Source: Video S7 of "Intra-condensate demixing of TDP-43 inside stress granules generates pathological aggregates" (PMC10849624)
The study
TDP-43 is an RNA-binding protein, normally mostly nuclear, that is found in cytoplasmic aggregates in ALS and other neurodegenerative diseases. The authors ask what role stress granules (cytoplasmic condensates of RNA and RNA-binding proteins that assemble under stress) and oxidative stress play in its aggregation, using living cells, purified proteins and simulations.

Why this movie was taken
Most of the cell work was done in another human cell line; this movie repeats the stress experiment in motor neurons derived from human iPS cells, a cell type affected in ALS. The cells were cotransfected with GFP-tagged TDP-43ΔNLS (green), whose nuclear localization signal is disrupted so that import does not complicate the view of the cytoplasm, and mCherry-tagged G3BP1 (magenta), a stress granule marker. They were imaged live after adding 100 µM arsenite, an oxidative stressor. Single merged panel; the printed clock runs from 0:00 to 67:00 min. Frame interval not stated. Scale bar 10 µm.

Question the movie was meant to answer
How are TDP-43ΔNLS and G3BP1 distributed in a motor neuron during arsenite stress, and how do the two distributions compare over time?

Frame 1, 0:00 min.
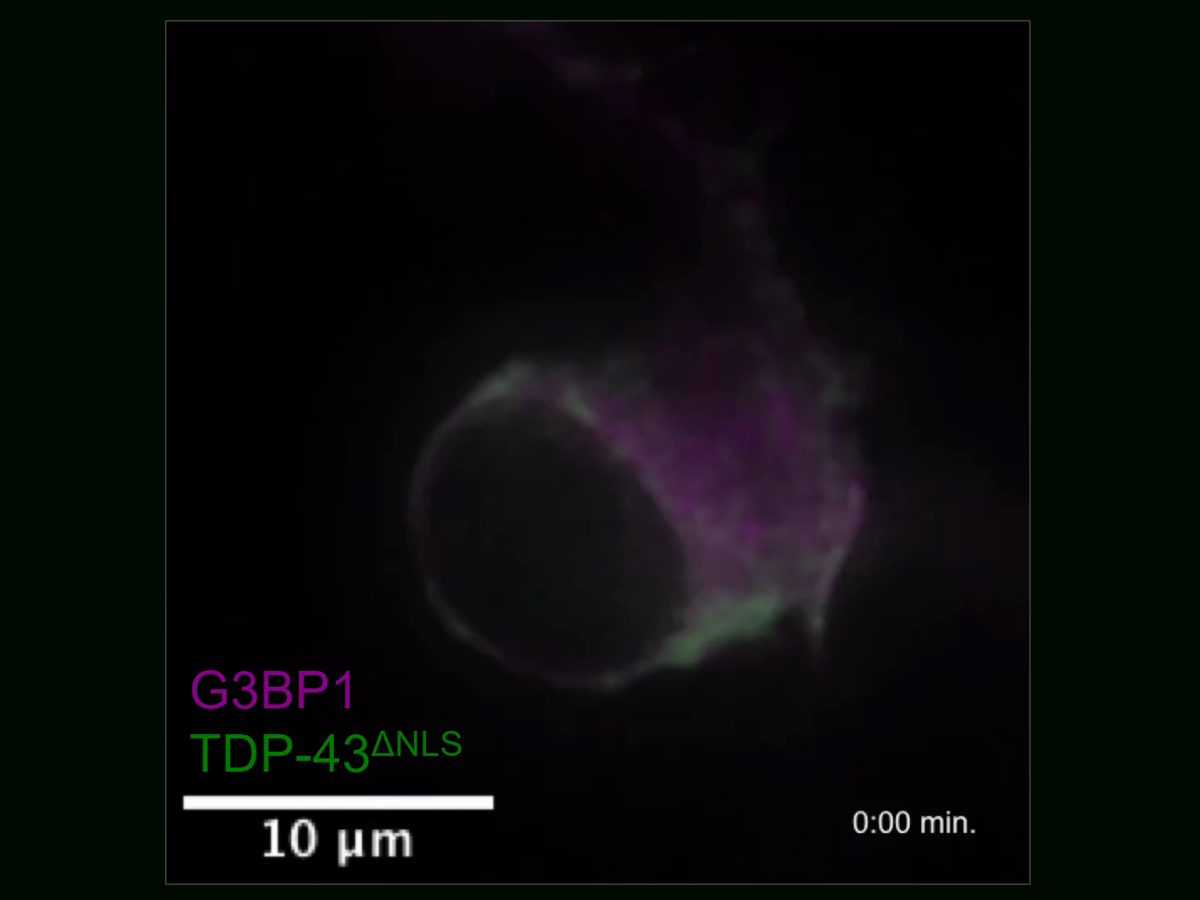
The subject is a single human iPSC-derived motor neuron: a cell body with a nucleus about 9 µm across pushed to one side, most of the cytoplasm on the other, and a neurite leaving from that cytoplasm-rich side. TDP-43 normally shuttles but resides mainly in the nucleus, binding RNA and regulating splicing. Here the disrupted import signal keeps the GFP-tagged protein in the cytoplasm, and the nucleus is accordingly dark. G3BP1 is also cytoplasmic and, in unstressed cells, stays dispersed while mRNAs are engaged by ribosomes. In other cells, arsenite triggers eIF2α phosphorylation, ribosomes run off, and the exposed mRNA drives G3BP1 to condense into stress granules. Arsenite also imposes oxidative stress, which may act on TDP-43 more directly. The experiment asks whether TDP-43ΔNLS enters these granules and whether it then stays mixed with G3BP1.

At time zero the neuron has no evident stress granules. G3BP1 spreads through the perinuclear cytoplasm, with only faint mottling, and weakly into the neurite. TDP-43ΔNLS shares this space but is relatively richer along the cell margin, especially in a soft-edged patch beside the nucleus. That patch could be a local cytoplasmic pool or an early accumulation; one frame cannot tell. The two proteins therefore overlap without matching exactly, even before condensation.

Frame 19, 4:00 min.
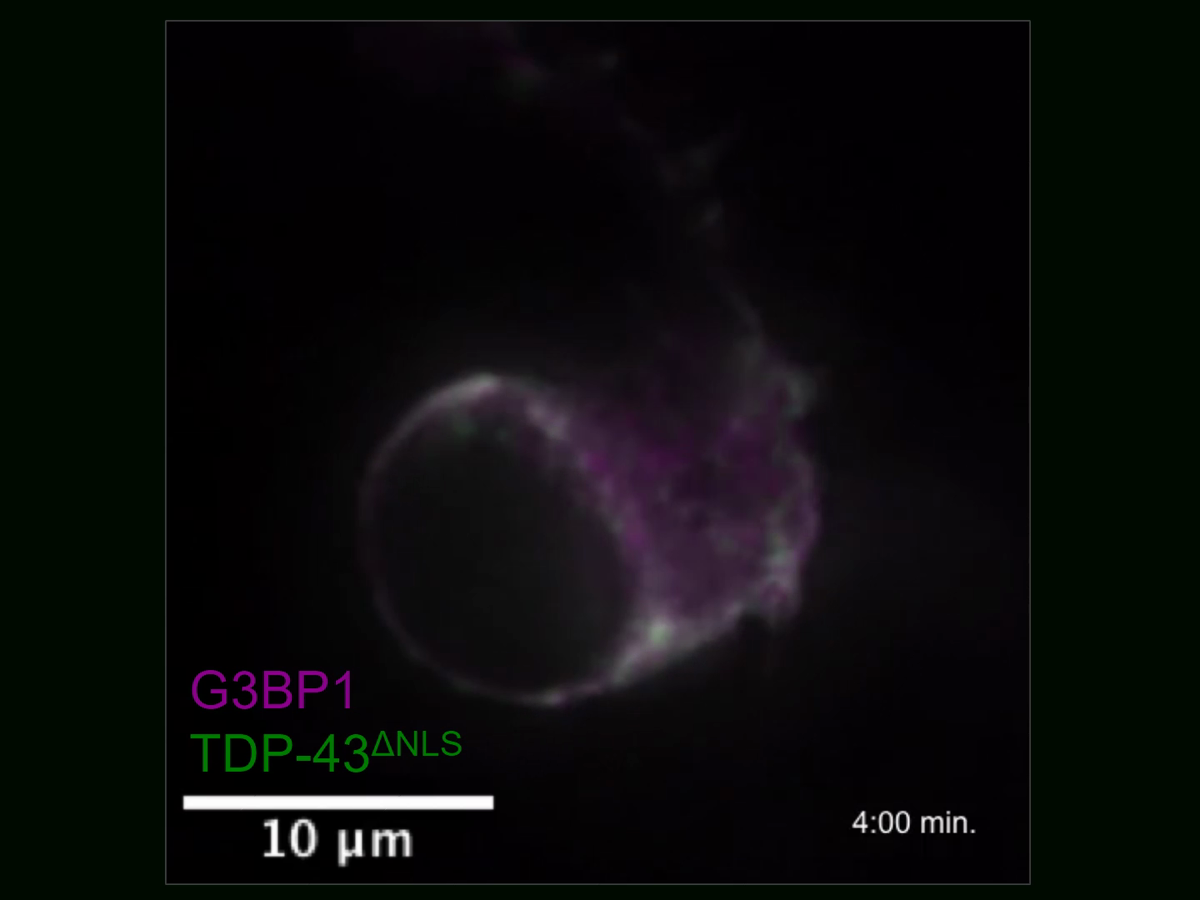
The neuron is still in the lag before clear stress granule assembly. G3BP1 remains spread through the cytoplasm with uneven, slightly coarser mottling, but no discrete, persistent granules stand out. In other cells, arsenite takes roughly ten minutes or more to stall translation and release enough mRNA for G3BP1 to condense, so a mostly dispersed state at 4 min fits that delay.

The TDP-43ΔNLS-rich patch beside the nucleus lost its distinctness within the first minute, and both proteins now overlap there. It was therefore not a stable early aggregate; the initial mismatch may have been a transient pool, or cell movement and focus separating the two channels. Within that region a small, compact spot containing both proteins has appeared by 4 min, and fine TDP-43ΔNLS-rich specks lie near the opposite cell margin. These could be the first clusters, or thick, folded cytoplasm in a moving cell; only persistence and growth would identify them as condensates.

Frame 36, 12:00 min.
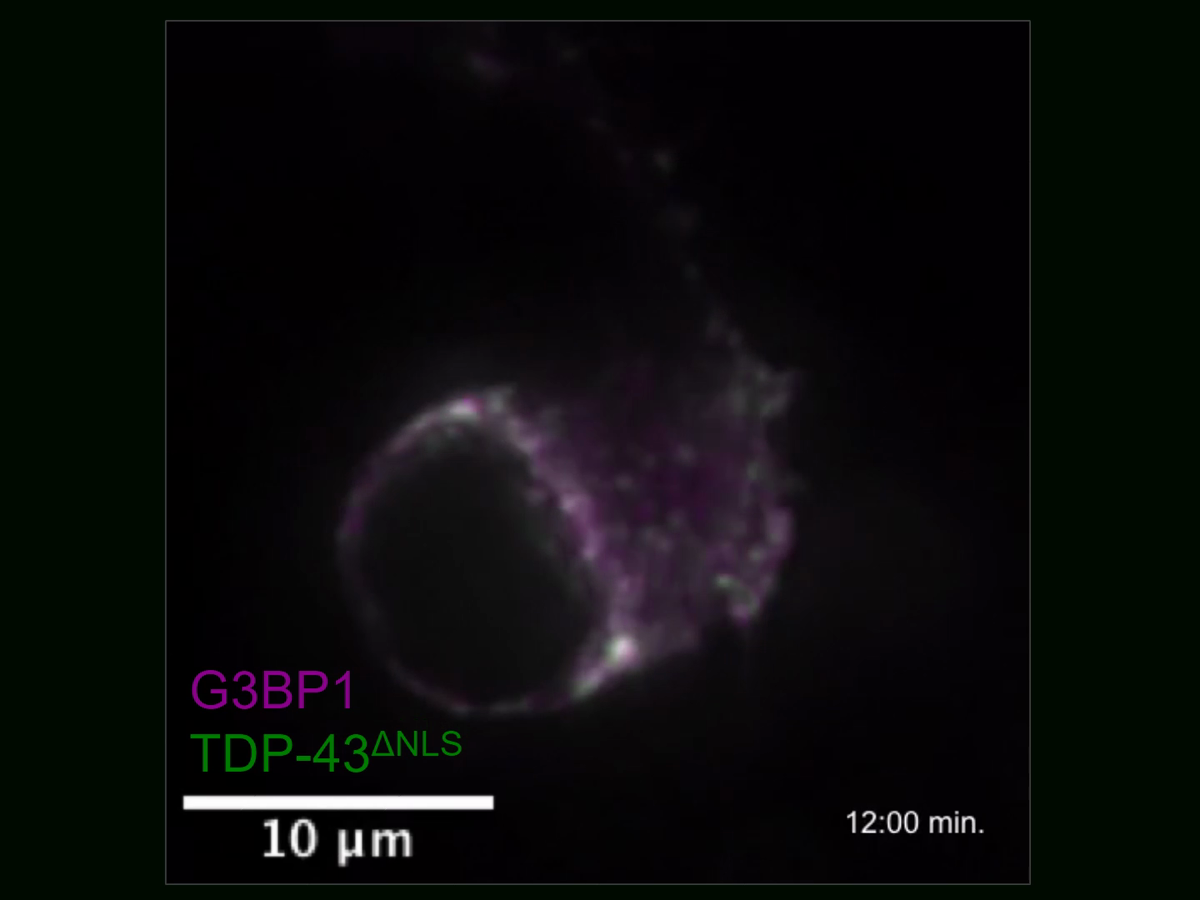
The neuron is leaving the lag phase: its cytoplasm is becoming granular as G3BP1 and TDP-43ΔNLS gather into small puncta, about half a micrometre or less across. Up to 10 min the change is slight, with only a few faint specks; by 12 min more dots stand out beside the nucleus, through the cell body and along the far margin. The G3BP1 haze between them has not yet fallen, so only a small share of the protein has condensed. This timing fits stress granule nucleation, in which mRNA released from stalled ribosomes probably brings G3BP1 together at many sites. A sharper focal plane may exaggerate the step.

Most puncta carry both proteins, so TDP-43ΔNLS appears to join early, probably through shared RNA. Some dots, notably near the far margin, look richer in TDP-43ΔNLS, but at this size that does not establish demixing. The spot in the corner beside the nucleus has persisted and become compact, which favours a condensate over a passing fold, although the cytoplasm there is also dense. The neurite is beaded too, too faintly to call these granules.

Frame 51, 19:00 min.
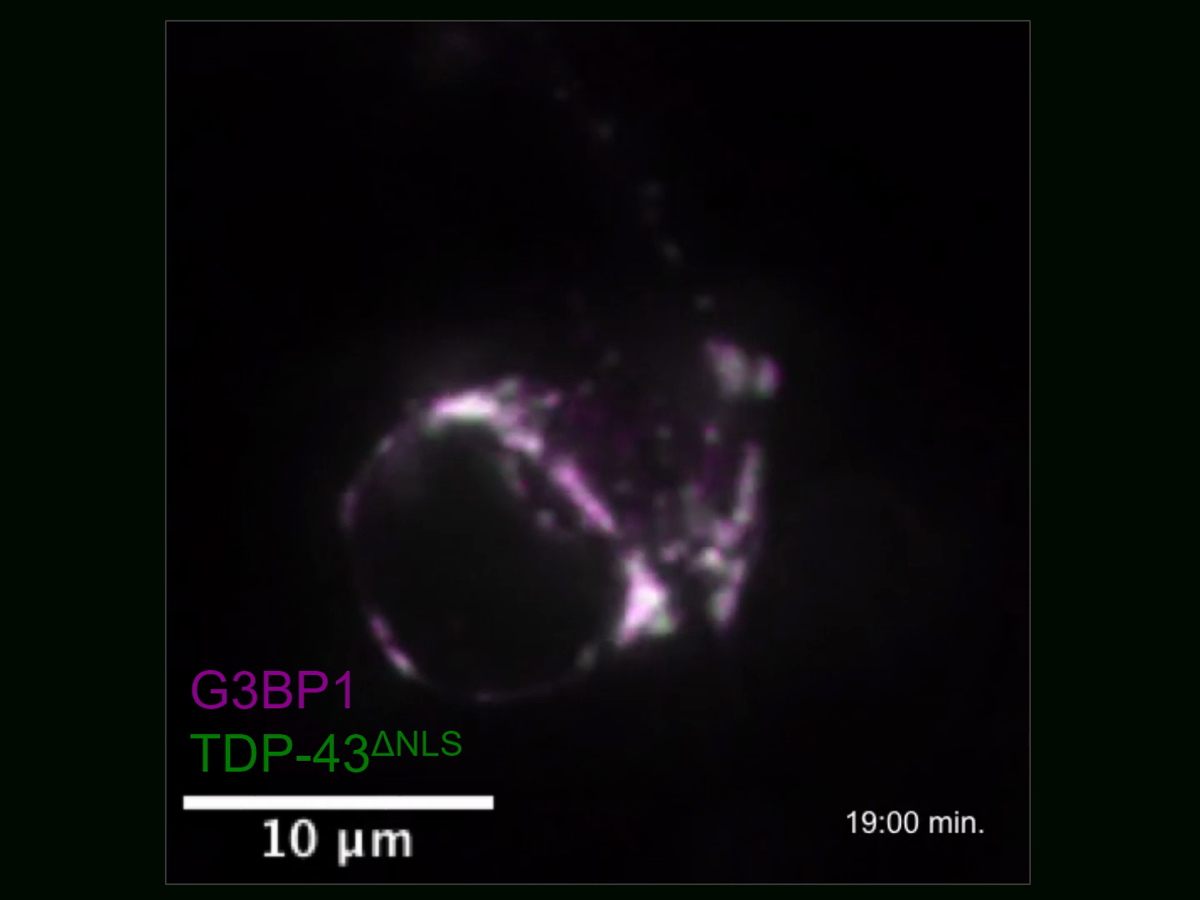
The neuron's stress granules are coarsening: many small puncta give way to fewer, larger and brighter G3BP1/TDP-43ΔNLS condensates. Between 13 and 16 min the nuclear border brightens and the persistent corner spot grows into an angular body, reaching about 2 by 3 µm by 19 min, which strongly supports its being a condensate. By 18–19 min the cap, a strip along the nucleus and patches at the far margin and neurite base are separated by dark gaps, and the haze has thinned. Growth probably combines recruitment of dispersed protein and RNA with fusion of neighbours, although individual mergers cannot be followed.

The bodies are elongated or wedge-shaped, probably because nucleus, membrane and organelles confine them, or because clusters have joined without rounding up.

TDP-43ΔNLS remains with G3BP1 in nearly every large body. The nuclear strip is richer in G3BP1, and some edges and small dots in TDP-43ΔNLS, but this is uneven composition rather than clear demixing.

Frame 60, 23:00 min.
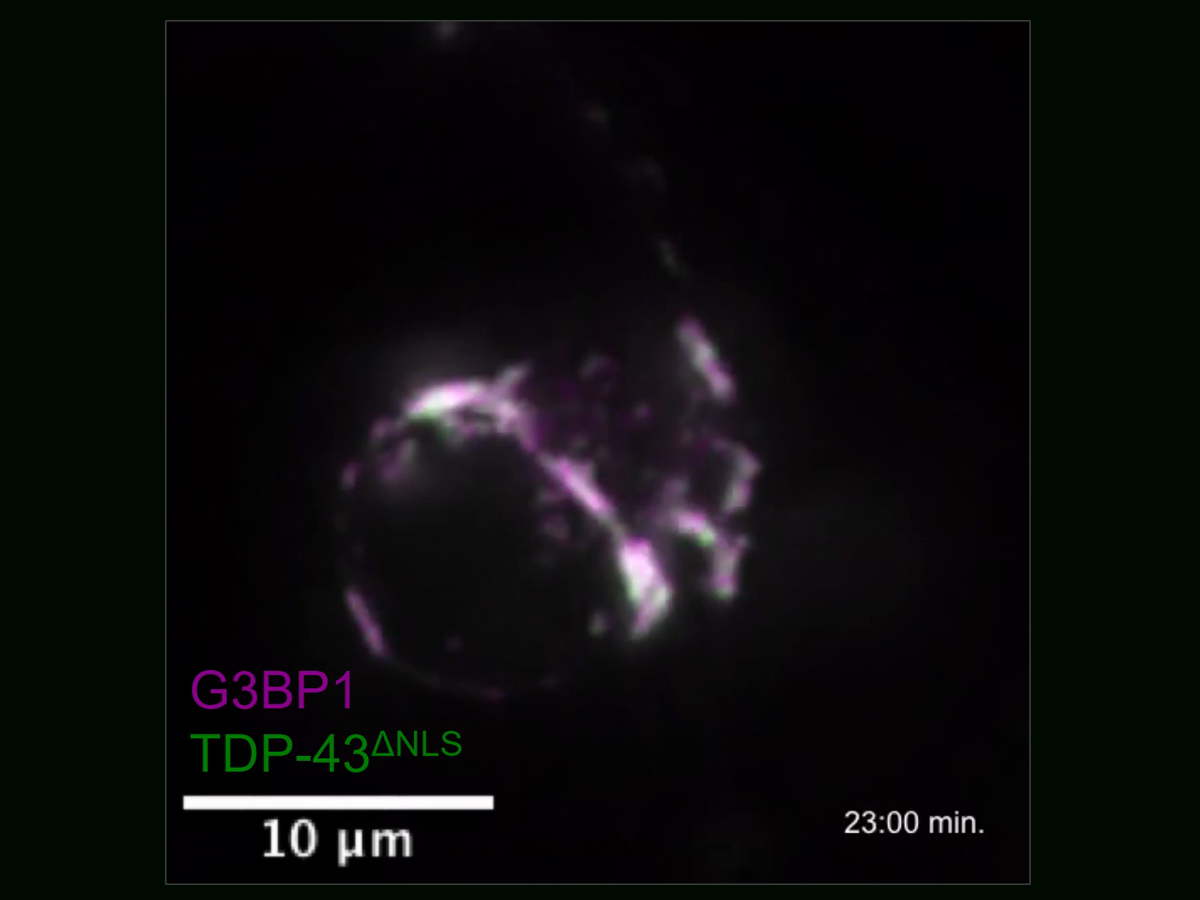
The neuron's stress granules are still coarsening, now mostly by neighbouring condensates joining rather than by new ones forming. At the neurite base, two adjoining lobes become one rod about 2.5 µm long by 22–23 min, the best candidate yet for a merger, although rotation could also hide the gap. Along the nucleus, the segmented strip becomes a nearly continuous bridge between cap and corner body, and clustered dots at the far margin give way to a few larger, angular pieces.

The bodies change outline from minute to minute yet do not round up. They are probably squeezed and pulled by the nucleus, membrane and organelles as the cell shifts; slow internal relaxation could contribute, but shape alone cannot show that they are solid.

TDP-43ΔNLS remains with G3BP1 in all the large bodies. TDP-43ΔNLS-rich edges come and go, so movement between channel exposures could explain them; no stable separate TDP-43ΔNLS domain is evident.

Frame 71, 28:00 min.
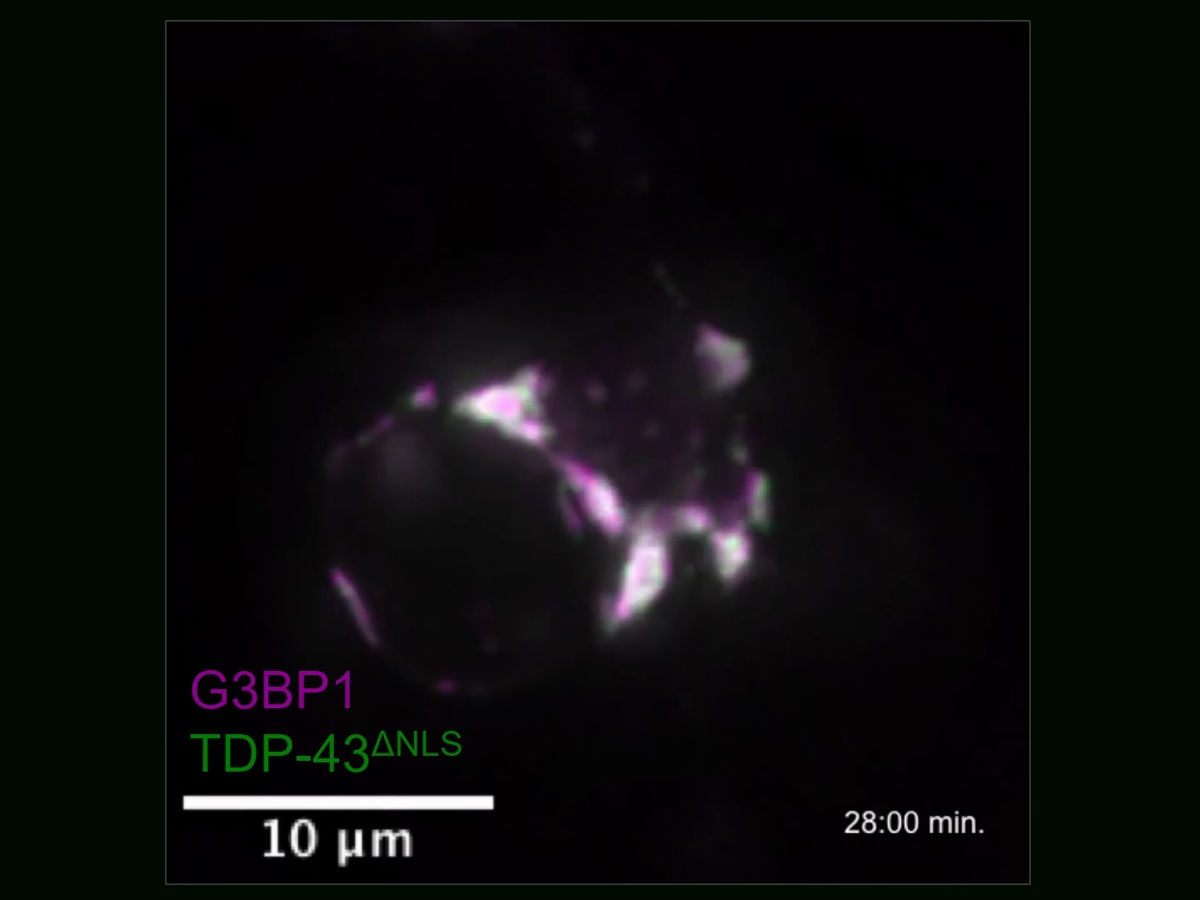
The neuron's stress granules are now compacting as well as joining. The cap beside the nucleus goes from a long arc to a forked body and, by 28 min, a solid triangle; the rod at the neurite base shortens into a blunt wedge, mostly after 26 min. At the far margin, thin hooked pieces thicken into a compact body linked by an arch to the corner condensate. Surface tension probably drives this, which would mean the material can still flow, although rotation or squeezing by surrounding structures could also shorten these outlines.

The bridge along the nucleus was not a lasting merger: by 25 min the strip had pulled away from the corner body and become a thicker spindle. Contact alone therefore does not show fusion.

TDP-43ΔNLS still accompanies G3BP1 in every large body. At 28 min the cap has a G3BP1-richer centre and paler rim, a possible sign of internal unevenness, but a single frame cannot establish demixing.

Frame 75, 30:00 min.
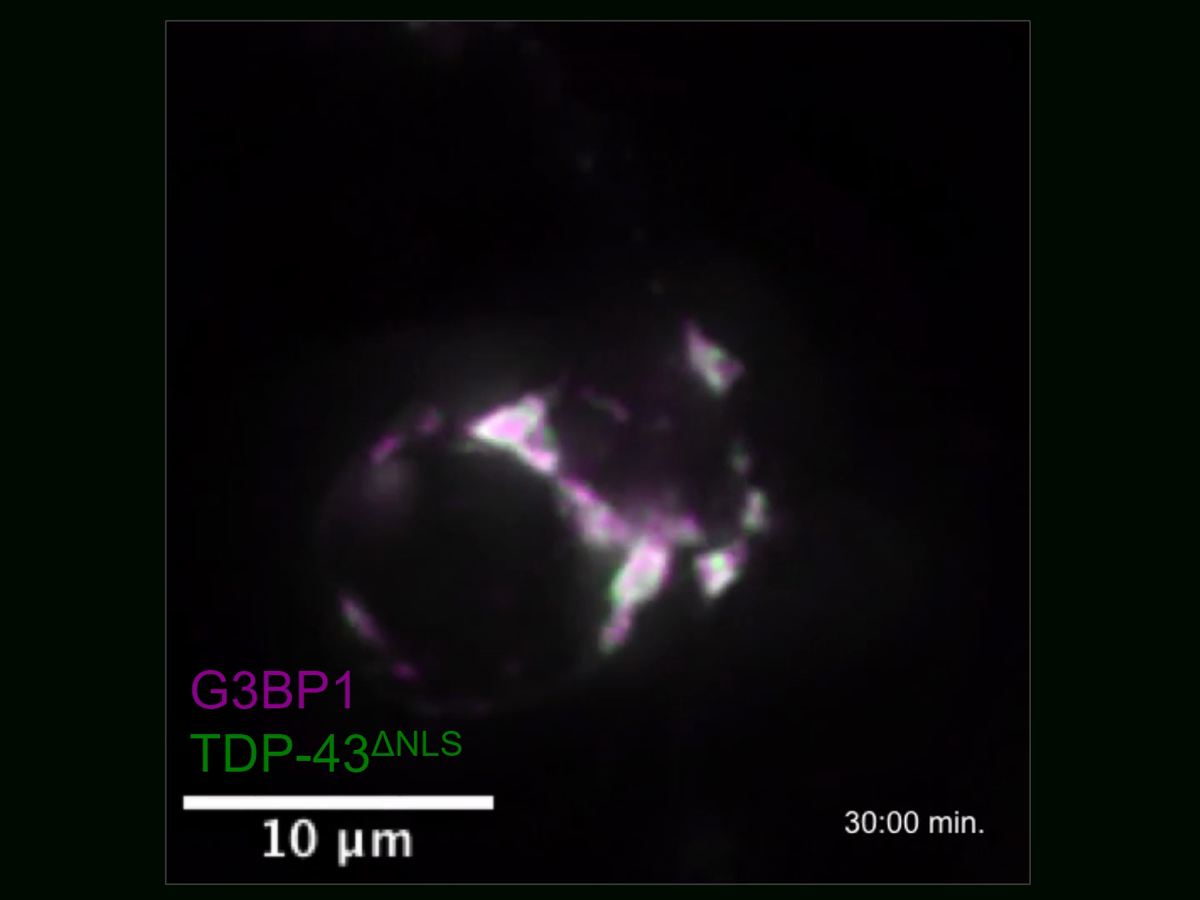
The neuron's stress granules keep changing contacts and shape, while their contents may be starting to sort internally. The spindle beside the nucleus meets the corner body again, but the arch from the corner to the far margin parts by 30 min, leaving a compact, separate body there. The corner body develops a narrow tail along the nucleus, and the neurite-base wedge becomes slender again. These reversals weaken my earlier surface-tension explanation; shifting confinement or rotation probably contributes much of the shape change.

TDP-43ΔNLS remains in all the large G3BP1 bodies, but a small spot richer in it, roughly half a micrometre across, is faint in the far-margin body at 29 min and clearer at 30 min. Similar small spots appear in the neurite-base body. The cap's G3BP1-rich centre has also persisted. This could be early demixing inside stress granules, but channel misalignment in moving bodies remains possible, so the spots must persist.

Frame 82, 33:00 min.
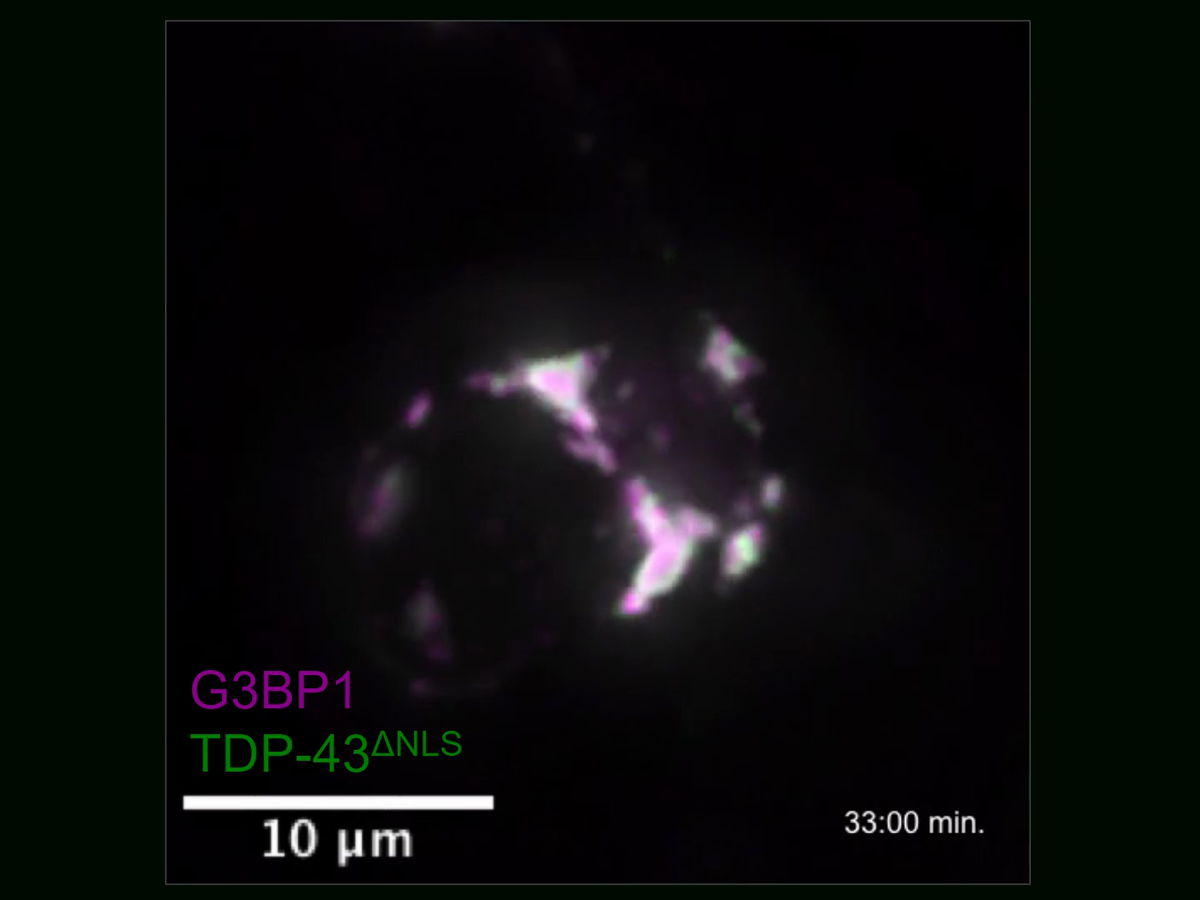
The neuron's condensates around the corner are joining into one larger body, while TDP-43ΔNLS stays unevenly distributed inside some granules. Until 32 min the spindle, the short arm toward the far margin and the corner body meet but remain distinguishable; by 33 min they form a continuous, bright three-armed condensate. Fusion probably contributes, but the nucleus and its surrounding granules shift markedly in the same minute, so a new viewing angle could also close the gaps. The three arms persist without rounding, consistent with confinement or slow relaxation. Meanwhile the remaining nuclear strip stays beside the cap but parts from the three-armed body, showing again that some contacts reverse.

The TDP-43ΔNLS-rich spot in the far-margin body blurs at 31 min, appears as two spots at 32 min and is distinct again at 33 min. Its recurrence as the body moves makes internal demixing more plausible than simple misalignment, though not yet certain. The cap and corner body keep G3BP1-richer centres with paler rims, the opposite arrangement, so sorting is not uniform among granules. In the cap, TDP-43ΔNLS itself is roughly 5-10% lower in the centre than nearer the edge from 30 to 33 min, a dip that blur alone would not create.

